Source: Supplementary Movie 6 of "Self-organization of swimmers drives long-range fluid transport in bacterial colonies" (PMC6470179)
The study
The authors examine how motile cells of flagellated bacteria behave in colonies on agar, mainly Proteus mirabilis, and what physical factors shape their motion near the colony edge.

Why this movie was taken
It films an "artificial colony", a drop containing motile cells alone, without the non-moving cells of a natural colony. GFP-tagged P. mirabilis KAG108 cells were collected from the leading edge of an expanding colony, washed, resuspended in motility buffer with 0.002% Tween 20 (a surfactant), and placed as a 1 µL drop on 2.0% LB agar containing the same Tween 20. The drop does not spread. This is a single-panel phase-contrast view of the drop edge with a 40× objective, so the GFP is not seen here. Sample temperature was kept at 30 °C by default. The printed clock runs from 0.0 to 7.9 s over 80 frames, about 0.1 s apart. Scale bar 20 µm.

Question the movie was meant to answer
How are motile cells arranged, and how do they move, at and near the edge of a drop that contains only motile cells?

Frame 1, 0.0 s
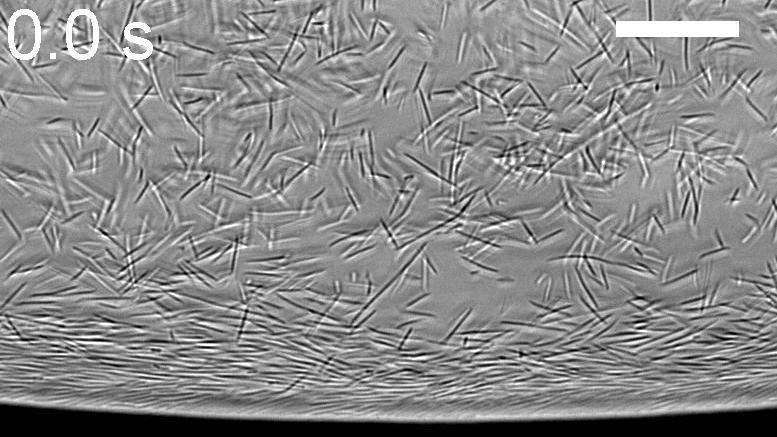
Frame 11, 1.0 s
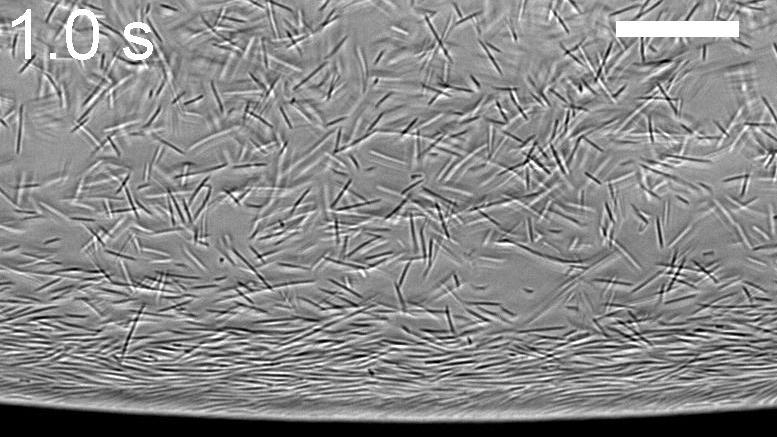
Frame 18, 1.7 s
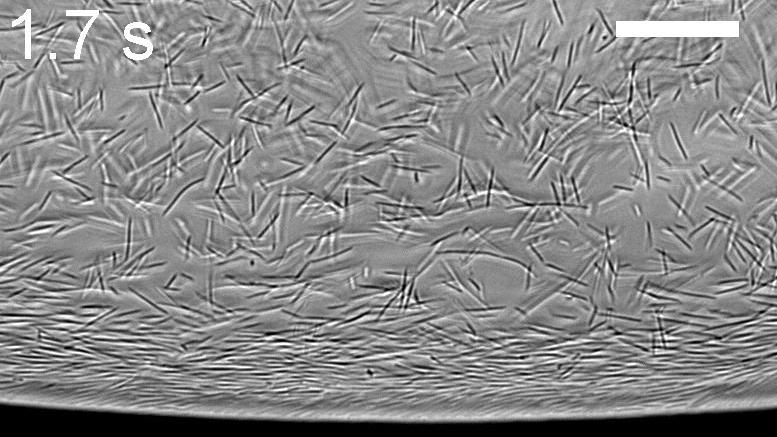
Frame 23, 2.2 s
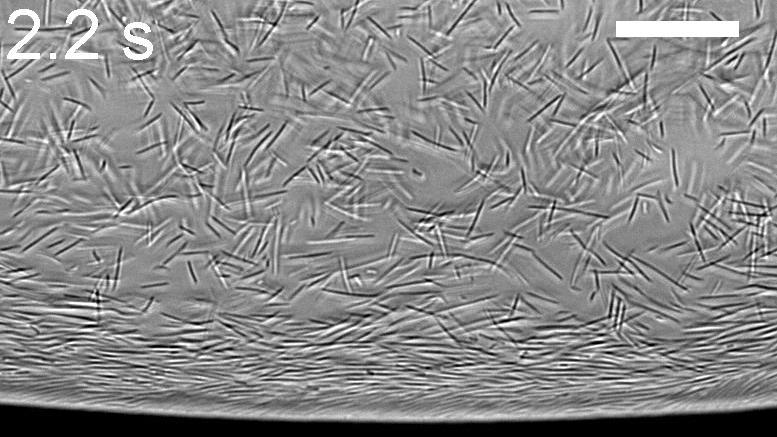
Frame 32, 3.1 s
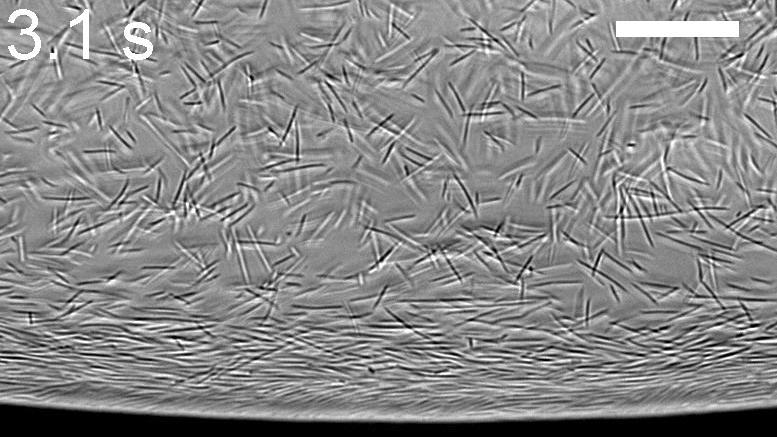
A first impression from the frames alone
One-way, single-handed rim stream of motile cells at about 15–16 µm/s. Seen: the outermost rods slide coherently along the fixed edge, clockwise around the drop as displayed, at near-constant speed and without a visible reversal for 7.9 s. Arrivals and rearrangements behind them do not disturb it. Known: flagellated swimmers curve with a fixed handedness near surfaces (E. coli clockwise near a solid, counterclockwise near liquid–air; PMC4438609). Inference: that handedness at the thin film edge may choose one circulation direction around the whole drop, so motile cells alone could make a long-range transport ring without non-moving cells. Whether it encircles the drop is not shown here.

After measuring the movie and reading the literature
Known clockwise ring of bacteria at drop edge
Bacteria packed along the outermost five to six micrometres of this drop all stream clockwise at about 15 micrometres per second; this is real, but it is the main result of the paper the movie comes from.

The first reader saw the outermost bacteria of the drop sliding one way along a fixed edge and suggested that swimming handedness sets one direction of circulation without any non-moving cells. The observation is right, the interpretation agrees with the evidence, and both are the source paper's own results. Missing first: this movie cannot test the cause, shows about 125 µm of one rim, and I found no count of direction over many drops.

I straightened the rim and measured how the cell pattern shifted between frames. From the edge to 5 µm inward it moves clockwise at 13 to 16 µm/s, slowing to 11 µm/s at 5 to 6 µm, and coherent motion vanishes just beyond. All 48 of 48 non-overlapping windows were clockwise, while frames 2 s apart gave a random sign. Speed is only roughly constant, falling from 16 to 14 µm/s and lower on the right. The edge does not move. Rim rods lean 8 to 12 degrees, noses against the edge, whereas the next layer lies parallel to it.

The same handedness appears in Movie 7 (56 of 56 windows), in a P. mirabilis colony (77 of 80) and in an E. coli colony (89 of 96), the last two at a top edge, where clockwise means rightward. A smooth-swimming B. subtilis colony has no such stream. Its slight lean is leftward, opposite to the paper's weak clockwise bias, and its edge is advancing, so this control shows only that the strong stream is absent. In the dilute Movie 8 the marked cell turns and leaves clockwise, but at least one other cell runs the other way. Single cells are therefore biased, not bound; the paper says that crowding makes the rim one-way.

The paper names this the outer motile ring and concludes from drops of motile cells alone that sessile cells are not required. Fig. 2 plots velocity against depth; its density panel reaches my speed, although its depth profile peaks lower. Supplementary Fig. 9 shows a separate outer band about 6 µm wide. Fig. 3 gives clockwise turning of single cells and a friction-torque model. More than 100 colonies were all clockwise. Passive flow is unlikely: plates were lidded, and tracers behind the rim of a drop run the opposite way, though none is plotted closer than about 6 µm.

As a discovery this scores low: it is a correct rediscovery of the published result.

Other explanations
1. Evaporative or Marangoni flow carrying passive cells (about 2%): the plates were lidded, and tracers in a drop with only the outer ring run the opposite way. In colonies, switching off rim motility with light stops that tracer flow. Not excluded directly within 6 µm of the edge. 2. Stage drift or edge motion (under 1%): edge SD 0.06 px, and the deeper layer does not share the shift. 3. Spontaneous symmetry breaking with random handedness (about 1-2%): same direction in 4 of 4 wild-type dense recordings measured, Movie 6 included, and in more than 100 colonies; by chance 4 of 4 alone would be weak. 4. Mirror-flipped display: would alter the label, not the one-way motion; the paper says clockwise from above, and top-edge movies run right while bottom-edge movies run left. 5. Aliasing of a faster stream at 10 frames/s (under 2%): Movie 7 at 30 frames/s gives the same speed.

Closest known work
Nearest, opened: PMC6470179 (the source paper): same movie, same clockwise rim, same motile-cells-only conclusion, same handedness argument; quoted width about 10 µm against 5-6 µm here. Left as new: nothing beyond drop-to-drop detail. PMC4438609 (first reader's citation, opened): simulation paper stating that non-tumbling E. coli swims clockwise near a solid and counterclockwise near liquid-air; background, not the rim. Source's ref. 51 (not opened): described there as clockwise edge flow of about 10 µm/s in expanding swarms, lasting under 1 min; my search for it returned no match. PMC11929451 (search abstract only): confined bacterial vortices with reversals. PMC13078776 (search abstract only): E. coli along lane sidewalls, attributed to clockwise circling.

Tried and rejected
Drift, repeated frames, static background and temporal aliasing were tested and rejected. A first pass on Movies 1 and 5 without subtracting the static background gave false zero speeds; with it subtracted the colony ring was recovered. Large peak values deeper in Movie 7 (-46 to -61 µm/s, correlation mostly 0.1-0.2) sit near the search limit and were not used. The +3.3 µm/s at 6.8-7.8 µm points the way of the paper's inner ring, but its two-frame correlation is 0.02 and coarser binning loses it. Automatic tracking of Movie 8 failed: 4 tracks, none the marked cell, so that movie is judged by eye only. Movie 5's slight leftward lean was not interpreted.

